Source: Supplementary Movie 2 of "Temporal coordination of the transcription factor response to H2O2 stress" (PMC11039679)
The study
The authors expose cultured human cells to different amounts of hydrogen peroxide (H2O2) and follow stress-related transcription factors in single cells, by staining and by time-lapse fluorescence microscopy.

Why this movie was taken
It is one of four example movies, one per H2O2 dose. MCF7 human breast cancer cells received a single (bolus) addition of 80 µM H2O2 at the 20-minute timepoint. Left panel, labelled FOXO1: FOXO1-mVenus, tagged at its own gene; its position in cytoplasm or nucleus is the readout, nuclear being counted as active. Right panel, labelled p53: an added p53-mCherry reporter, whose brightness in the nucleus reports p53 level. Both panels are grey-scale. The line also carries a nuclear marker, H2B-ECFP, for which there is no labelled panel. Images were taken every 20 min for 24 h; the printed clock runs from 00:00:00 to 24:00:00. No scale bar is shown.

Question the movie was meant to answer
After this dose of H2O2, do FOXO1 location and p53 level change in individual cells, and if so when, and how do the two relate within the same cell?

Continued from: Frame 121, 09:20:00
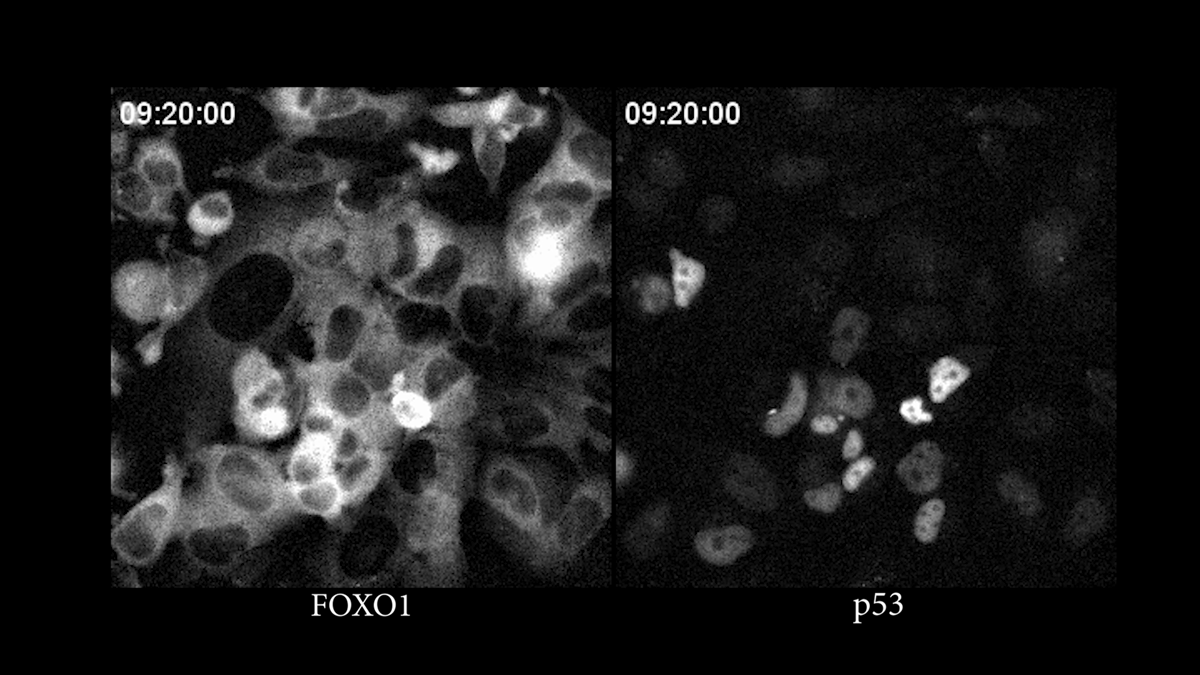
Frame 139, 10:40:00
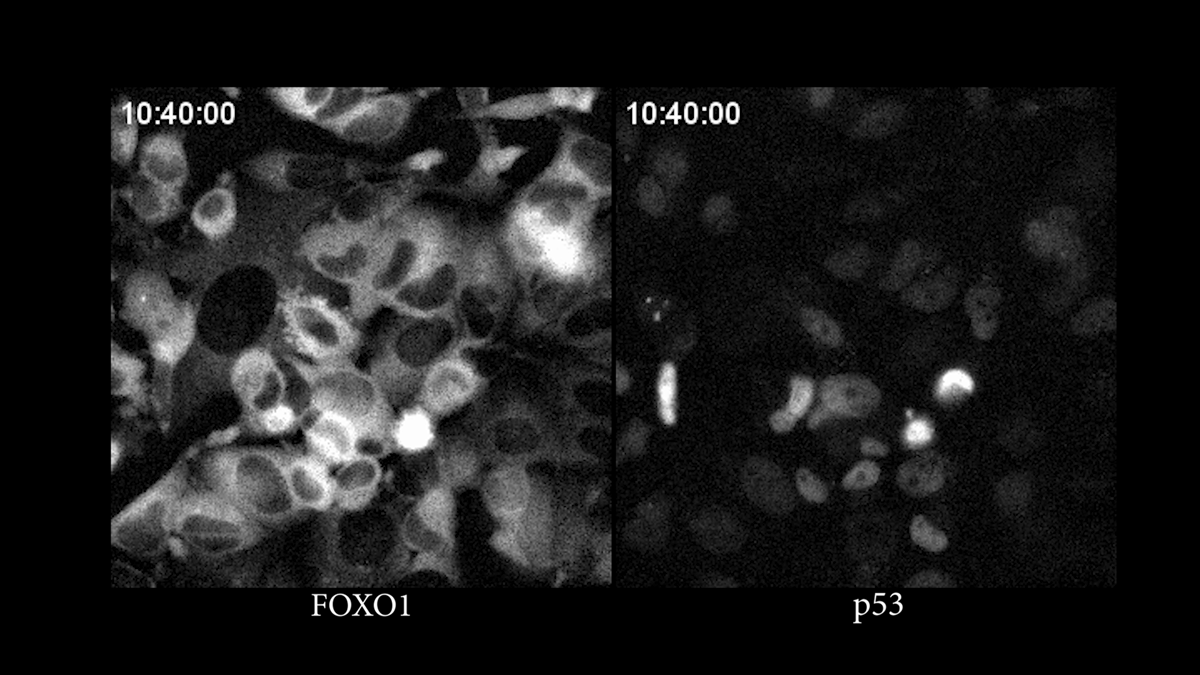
The p53 response is now out of step between cells: some are still shutting down their first pulse while others may be starting a second. The lower-left nucleus that had persisted fades to near background while FOXO1 stays excluded. Meanwhile dim upper and right-hand nuclei, nearly blank at 09:20, emerge by 10:20 and are clearer by 10:40. Several of them already excluded FOXO1 sharply, so refocusing alone is unlikely. In MCF7 cells, persistent damage signalling can drive repeated p53 pulses, though this rise is still weak. FOXO1 shows no coordinated return.

The dying cell condenses into a compact body bright for both reporters. Its p53-rich neighbour, which I called intact, bends its nucleus by 09:40 and compacts it into a cap by 10:40 as the cell rounds and its FOXO1 exclusion weakens. It may be dying too, although its summed p53 falls and a darker nucleus remains visible.

The central cell that blebbed earlier resumes blebbing from about 10:00 and contracts while keeping FOXO1 out. Its p53 has meanwhile fallen to about a third of its 07:20-07:40 peak, so vigorous blebbing requires neither high reporter p53 nor nuclear FOXO1.

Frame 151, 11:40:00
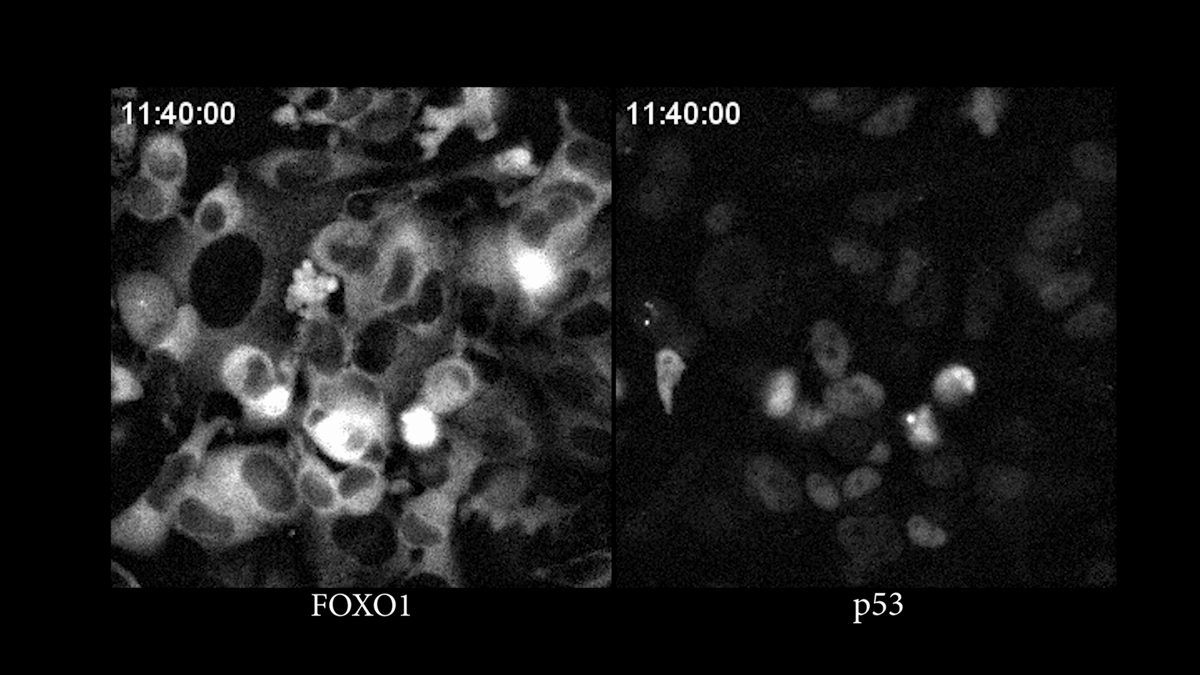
The damage response stays asynchronous, with more cells hinting at a second p53 rise while FOXO1 remains largely cytoplasmic. The very large left nucleus regains a faint p53 outline by 11:20 and keeps it at 11:40, always sharply excluding FOXO1; a large lower-centre nucleus and some right-hand ones also become clearer. Other upper-central nuclei dim, as does one below the dying cell, so this is no synchronous wave. Residual damage signalling probably drives these weak rises.

The blebbing cell beside the very large nucleus keeps a smooth p53-containing nucleus, which becomes a fuller oval, while a bead-like cluster lacking clear nuclear p53 ends up above it. The cell may have shed blebs and respread, though the beads could belong to an overlying dying cell.

The capped p53-rich nucleus rounds out rather than fragmenting, so its death remains unproven. In the left cluster, the bent p53-rich nucleus compacts beside intense FOXO1 signal by 11:40, probably as its cell rounds, so this brightening need not be induction.

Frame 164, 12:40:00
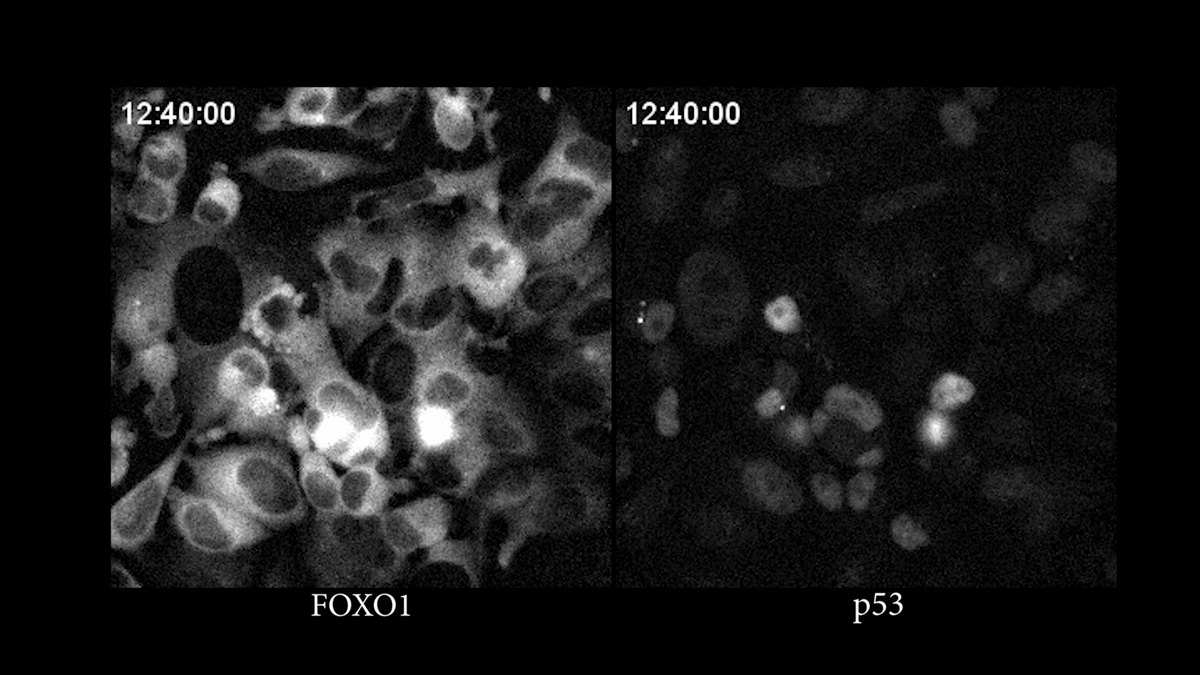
A second p53 rise looks more convincing in some cells, while others lose theirs and FOXO1 stays cytoplasmic. The very large left nucleus becomes steadily clearer in p53 through 12:40, to about half its first peak, always excluding FOXO1, which suits renewed damage signalling. The large lower-centre nucleus dims again by 12:00 and several upper-central ones fade, so timing remains individual.

The cell beside the very large nucleus respreads by 12:00, then blebs and retracts upward as its nucleus brightens. Its summed p53 rises by about 60% from 11:40 to 12:40, which compaction alone should not produce, so it is probably starting a real second pulse while FOXO1 remains excluded.

The capped p53-rich neighbour of the dying cell regains clearer FOXO1 exclusion by 12:40, so my suspicion that it was dying now looks wrong. An intensely FOXO1-bright rounded cell toward the upper right flattens between 12:20 and 12:40, revealing a lobed nucleus without FOXO1, perhaps after stress rounding or abnormal mitosis.

In the left cluster, the bent nucleus loses p53 to near background within an hour, a real loss rather than mere respreading. A compact body bright in both reporters remains beside it and may be a dying or engulfed cell.

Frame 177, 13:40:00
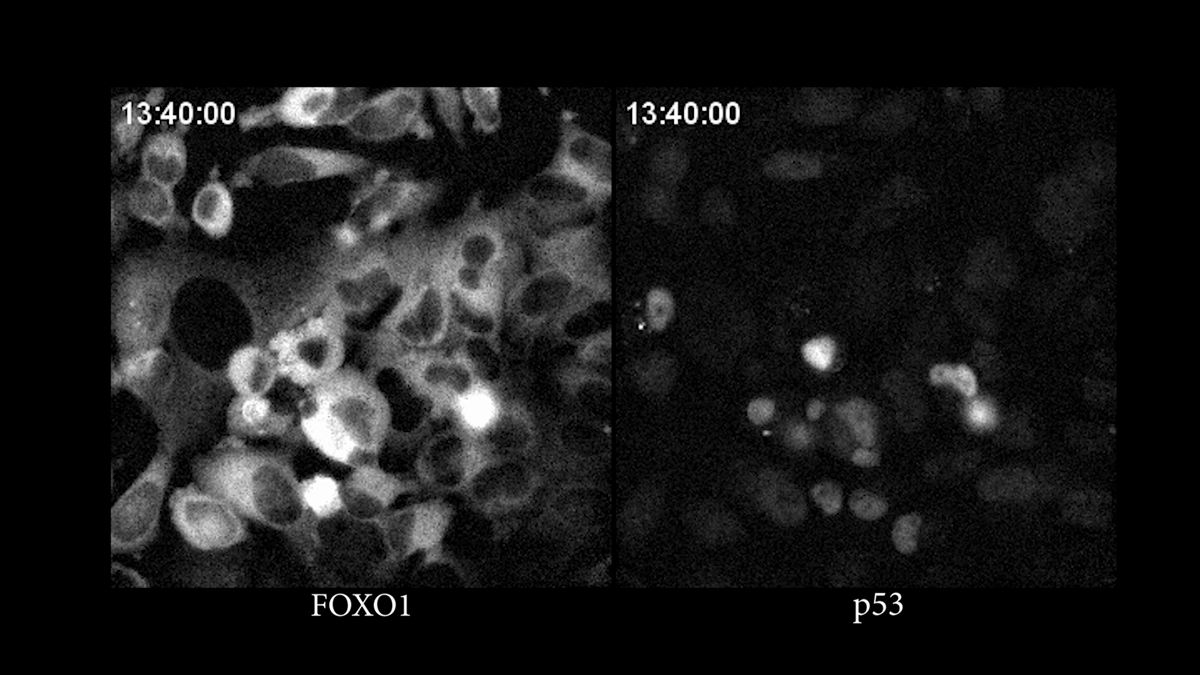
The weak second p53 rise is ending in several cells, while FOXO1 stays cytoplasmic. The very large left nucleus dims from 13:00 and is near background by 13:40 while still sharply excluding FOXO1. A loss within about an hour suits restored MDM2-driven degradation more than defocus. Several upper-right nuclei dim too. At far left, the once p53-bright elongated nucleus has faded, while the speckled nucleus of its rounded neighbour brightens, and a lower-right one persists, so cells still keep their own timing.

The blebbing cell cycles rather than simply deteriorating: it smooths by 13:00, rounds by 13:20 and blebs again by 13:40. Its summed p53 keeps climbing, to about twice the 11:40 level, so a second pulse is building as the nucleus also becomes more compact. FOXO1 stays out, and death remains unproven.

The dying cell's p53-rich neighbour bends its nucleus into a kidney shape but still excludes FOXO1 as the bright body shifts aside. Physical pressing could explain its earlier cap. Below the left cluster, one small cell becomes intensely FOXO1-bright by 13:40, hiding its exclusion, without a matching p53 gain; rounding is likelier than induction.

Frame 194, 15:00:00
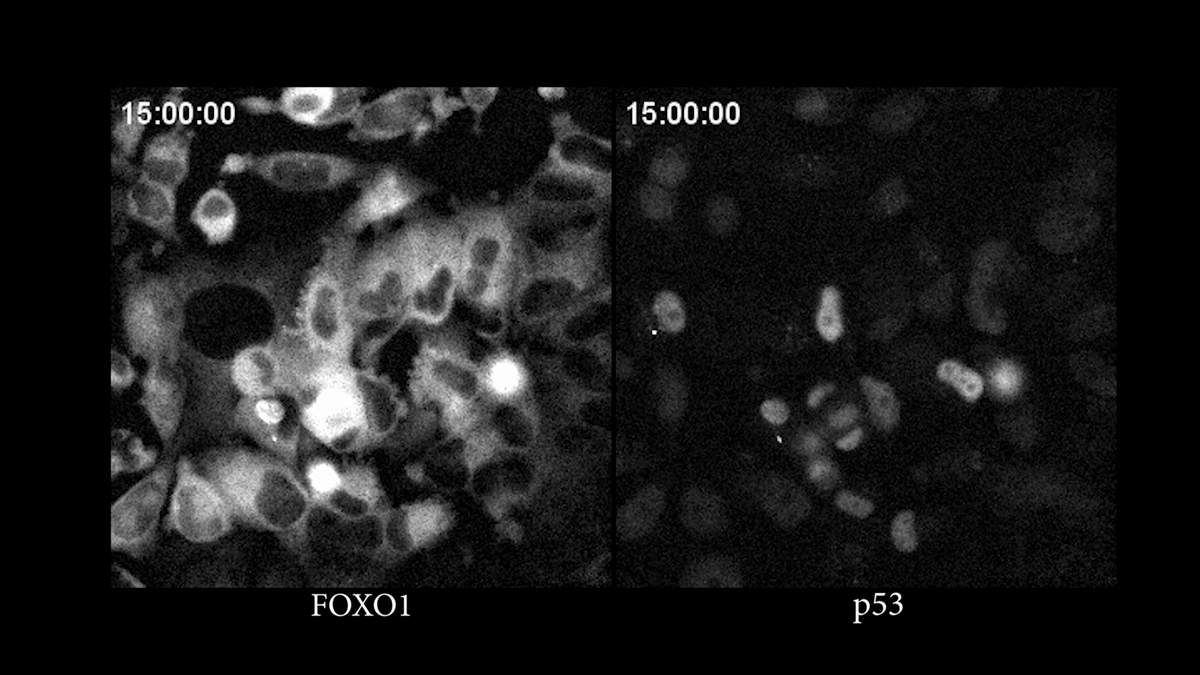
The p53-rich cells at the centre are mostly surviving and respreading, while FOXO1 stays cytoplasmic without a coordinated return. The blebbing cell beside the very large nucleus spreads upward by 14:00. Its summed p53 tops out around 14:20, about seven hours after its first peak, then begins to fall as the nucleus lengthens and shows a nucleolus-like hole, still largely FOXO1-poor. That looks like the crest of a second p53 pulse in a living cell. The dying cell's neighbour likewise straightens its bent nucleus by 14:40 and extends a ruffled, spiky edge as the still-bright body separates.

The small FOXO1-bright cell below the left cluster instead stays rounded. It sheds material at 14:00, and a compact p53 spot appears beside it by 14:40, so it may be dying.

p53 nuclei around the central FOXO1-bright body flatten into crescents, probably pressed by it; engulfment, known in MCF7 as entosis (PMC12524069), is possible but unproven. Elsewhere, upper-left and lower-left nuclei and a curved one at upper right become slightly clearer in p53 while the very large nucleus stays nearly blank, so weak re-induction remains asynchronous.

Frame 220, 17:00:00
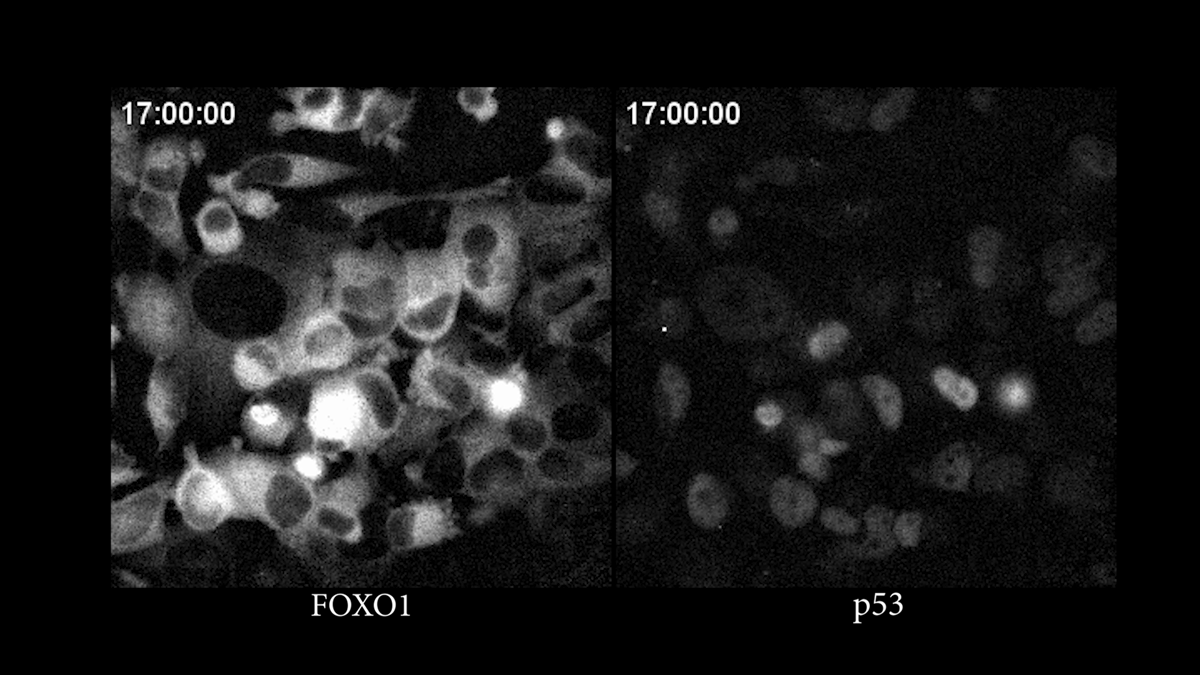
Damaged cells are again starting p53 rises on their own schedules, without bringing FOXO1 back into the nucleus. The very large left nucleus, nearly blank at 15:00, faintly re-emerges around 16:20 and shows nucleolus-like holes by 17:00, always sharply excluding FOXO1. Two lower-left nuclei also gain p53, one with clear FOXO1 exclusion. The far-left p53-rich nucleus instead fades steadily to near background. Residual damage signalling against MDM2 feedback probably produces these opposite trends.

The formerly blebbing cell rounds out its nucleus and shifts toward the left cluster as its p53 dims, further evidence for survival. The dying cell's neighbour briefly compacts its nucleus around 15:40, then lengthens it again, so it too remains resilient.

A crescent nucleus moves around the central FOXO1-bright body, from side to top by 15:40 and back by 17:00. Such circling strengthens the case for a cell inside another, though close overlap remains possible. The small FOXO1-bright cell below shrinks further, consistent with dying.

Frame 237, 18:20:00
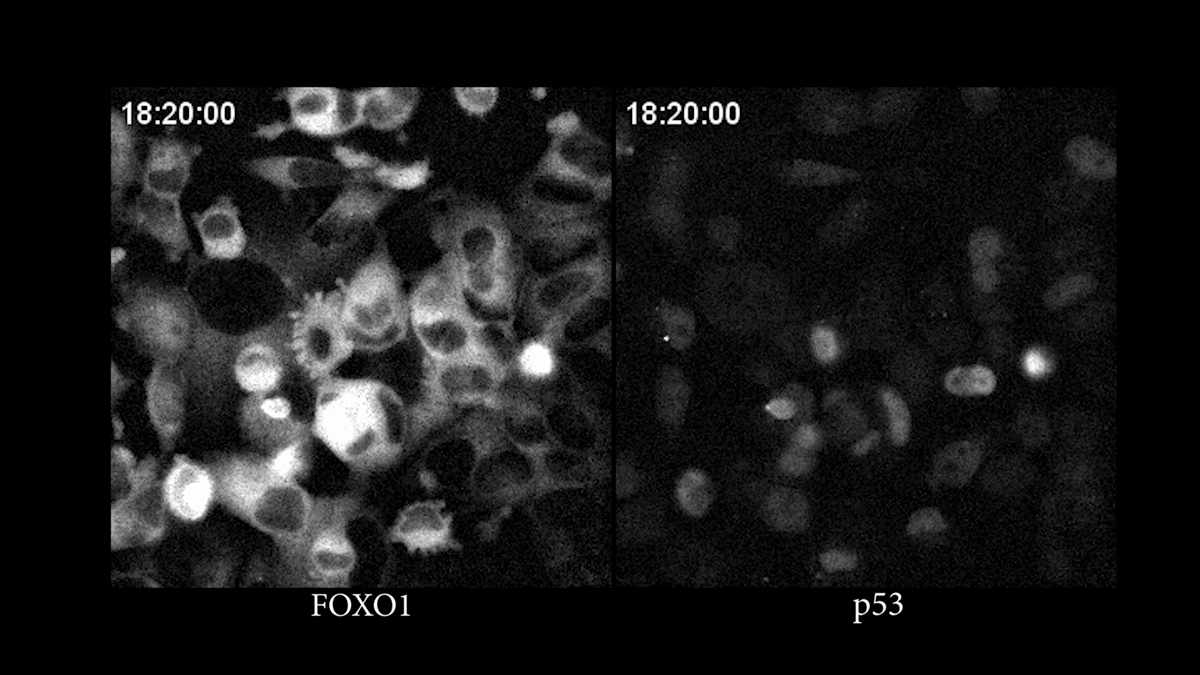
The p53 re-induction stays asynchronous and weak, and FOXO1 makes no coordinated return. The very large left nucleus is strongest around 17:40, then loses about half its p53 by 18:20 while still excluding FOXO1. This is its third pulse, after peaks near 06:20 and 12:40, so the spacing of five to six hours is close to the roughly 5-hour mean period reported for p53 oscillations in damaged MCF7 cells (PMC4671655). MDM2 feedback probably ends each one. A right-hand nucleus also fades, while the elongated upper-left cell again shows modest p53.

The formerly blebbing cell moves away from the left cluster with a fringed edge. Its nucleus stretches by 18:00 and shortens by 18:20, bright in p53 but FOXO1-poor, so it remains a mobile survivor. The dying cell's neighbour constricts its nucleus into two lobes without fragmenting.

At lower left, one p53-positive cell rounds, its nucleus shrinks and FOXO1 exclusion becomes unclear; thicker cytoplasm is likelier than regulated entry.

Around the central FOXO1-bright body, a second p53-positive, FOXO1-poor nucleus slides along the lower edge. This fits a binucleate host engulfing a cell, or simply two overlapping neighbours.

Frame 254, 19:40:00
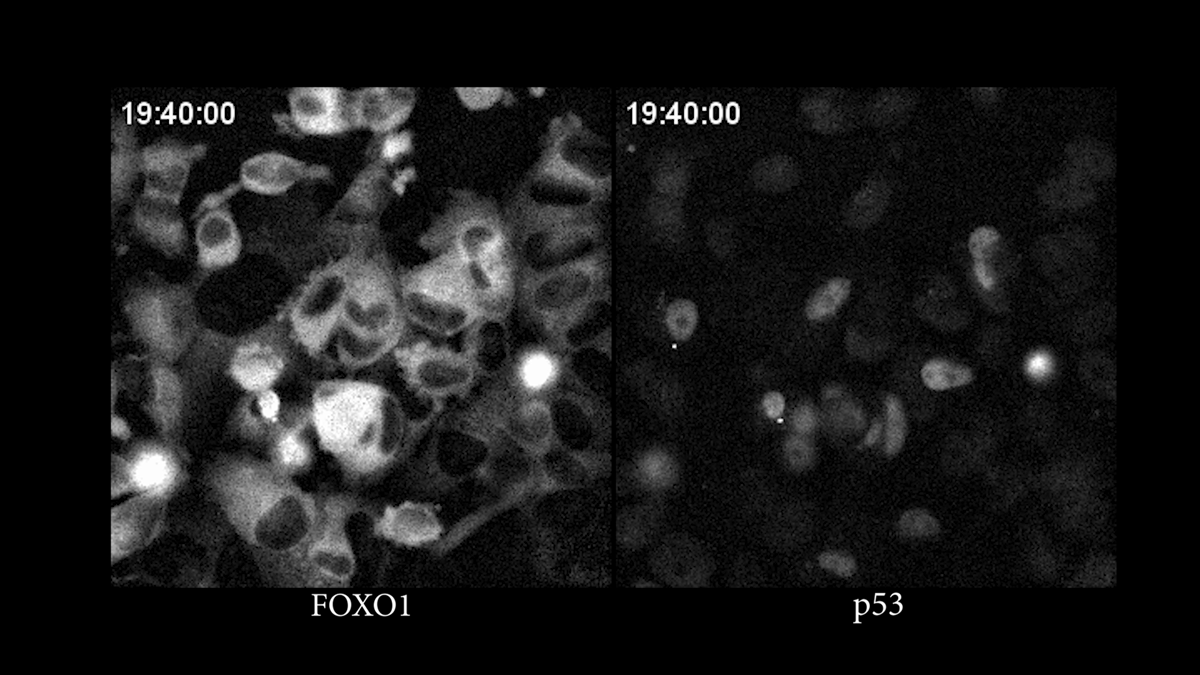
Most cells are back to low p53 between pulses, and FOXO1 stays cytoplasmic, so no new coordinated response has begun by 19:40. Several right-hand and lower-left nuclei lose p53, and the very large left nucleus stays nearly blank while excluding FOXO1, as expected if MDM2-driven turnover again prevails. The far-left nucleus instead brightens from about 18:40 and shows a nucleolus-like hole, probably another individually timed rise, though sharper focus or compaction could contribute.

The lower-left cell completes its rounding by 18:40, becomes intensely FOXO1-bright, then drifts outward while its p53 nucleus blurs and dims. It has probably lifted off the substrate; death is possible, but mitotic rounding is not excluded, and defocus prevents reading true p53 loss or FOXO1 entry.

Both survivors keep excluding FOXO1. The formerly blebbing cell lengthens its p53-rich nucleus, smooths its fringe and returns to the left cluster. The dying cell's neighbour goes from two lobes to a compact oval by 18:40, then lengthens, so that constriction was reversible bending, not fragmentation.

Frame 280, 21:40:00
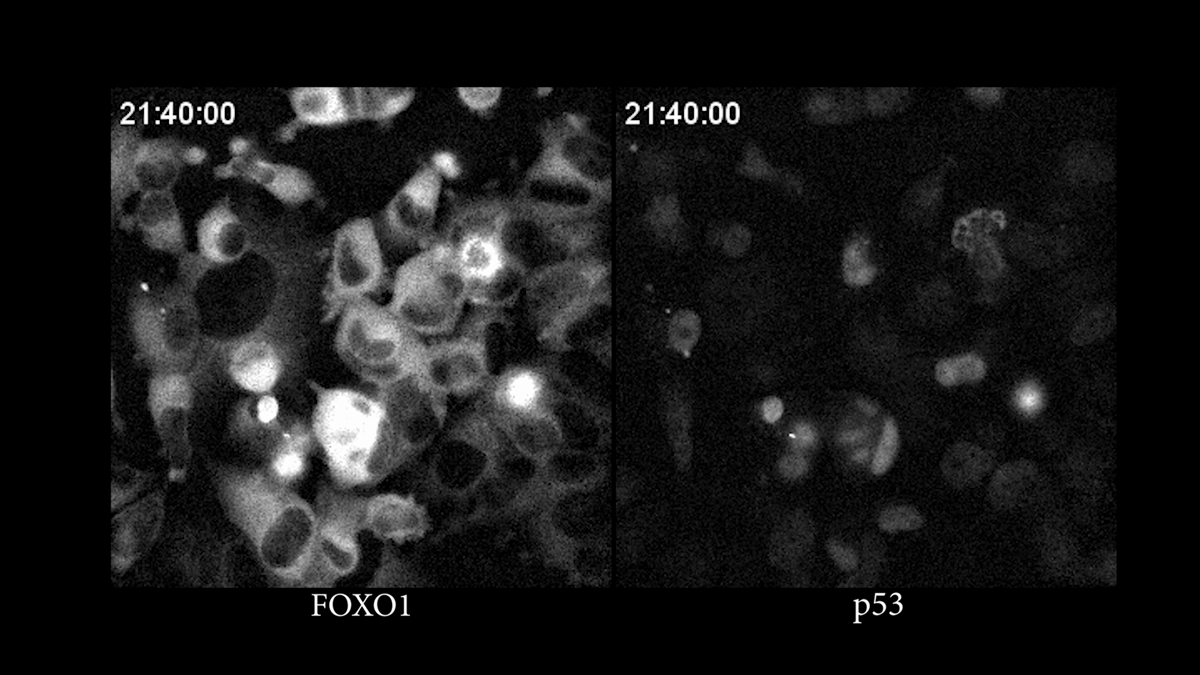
At upper right, one of the p53-positive nuclei appears to be breaking up, while surrounding cells keep FOXO1 cytoplasmic. The curved nucleus there condenses into a bright cap at 20:00, then separates into rim-bright pieces by 21:20 that are clearer by 21:40. FOXO1 meanwhile concentrates around it, first as an arc and then as an intense ring. This suggests apoptosis, with p53 reporter left around the condensed fragments, although micronuclei or injury inside an overlapping neighbour remain possible. A dimmer p53-positive nucleus persists just below. Collapse probably accounts for the early brightening, so it need not mean induction.

Elsewhere, two lower-right nuclei become outlined in p53 by 21:40, at least one with sharp FOXO1 exclusion. They may be starting another individually timed rise, though better focus could help. The very large left nucleus stays nearly blank.

The formerly blebbing cell moves up and out of the left cluster, and it and the other survivor remain intact and FOXO1-excluding. The rounded lower-left cell disappears by 20:00, supporting detachment rather than division.

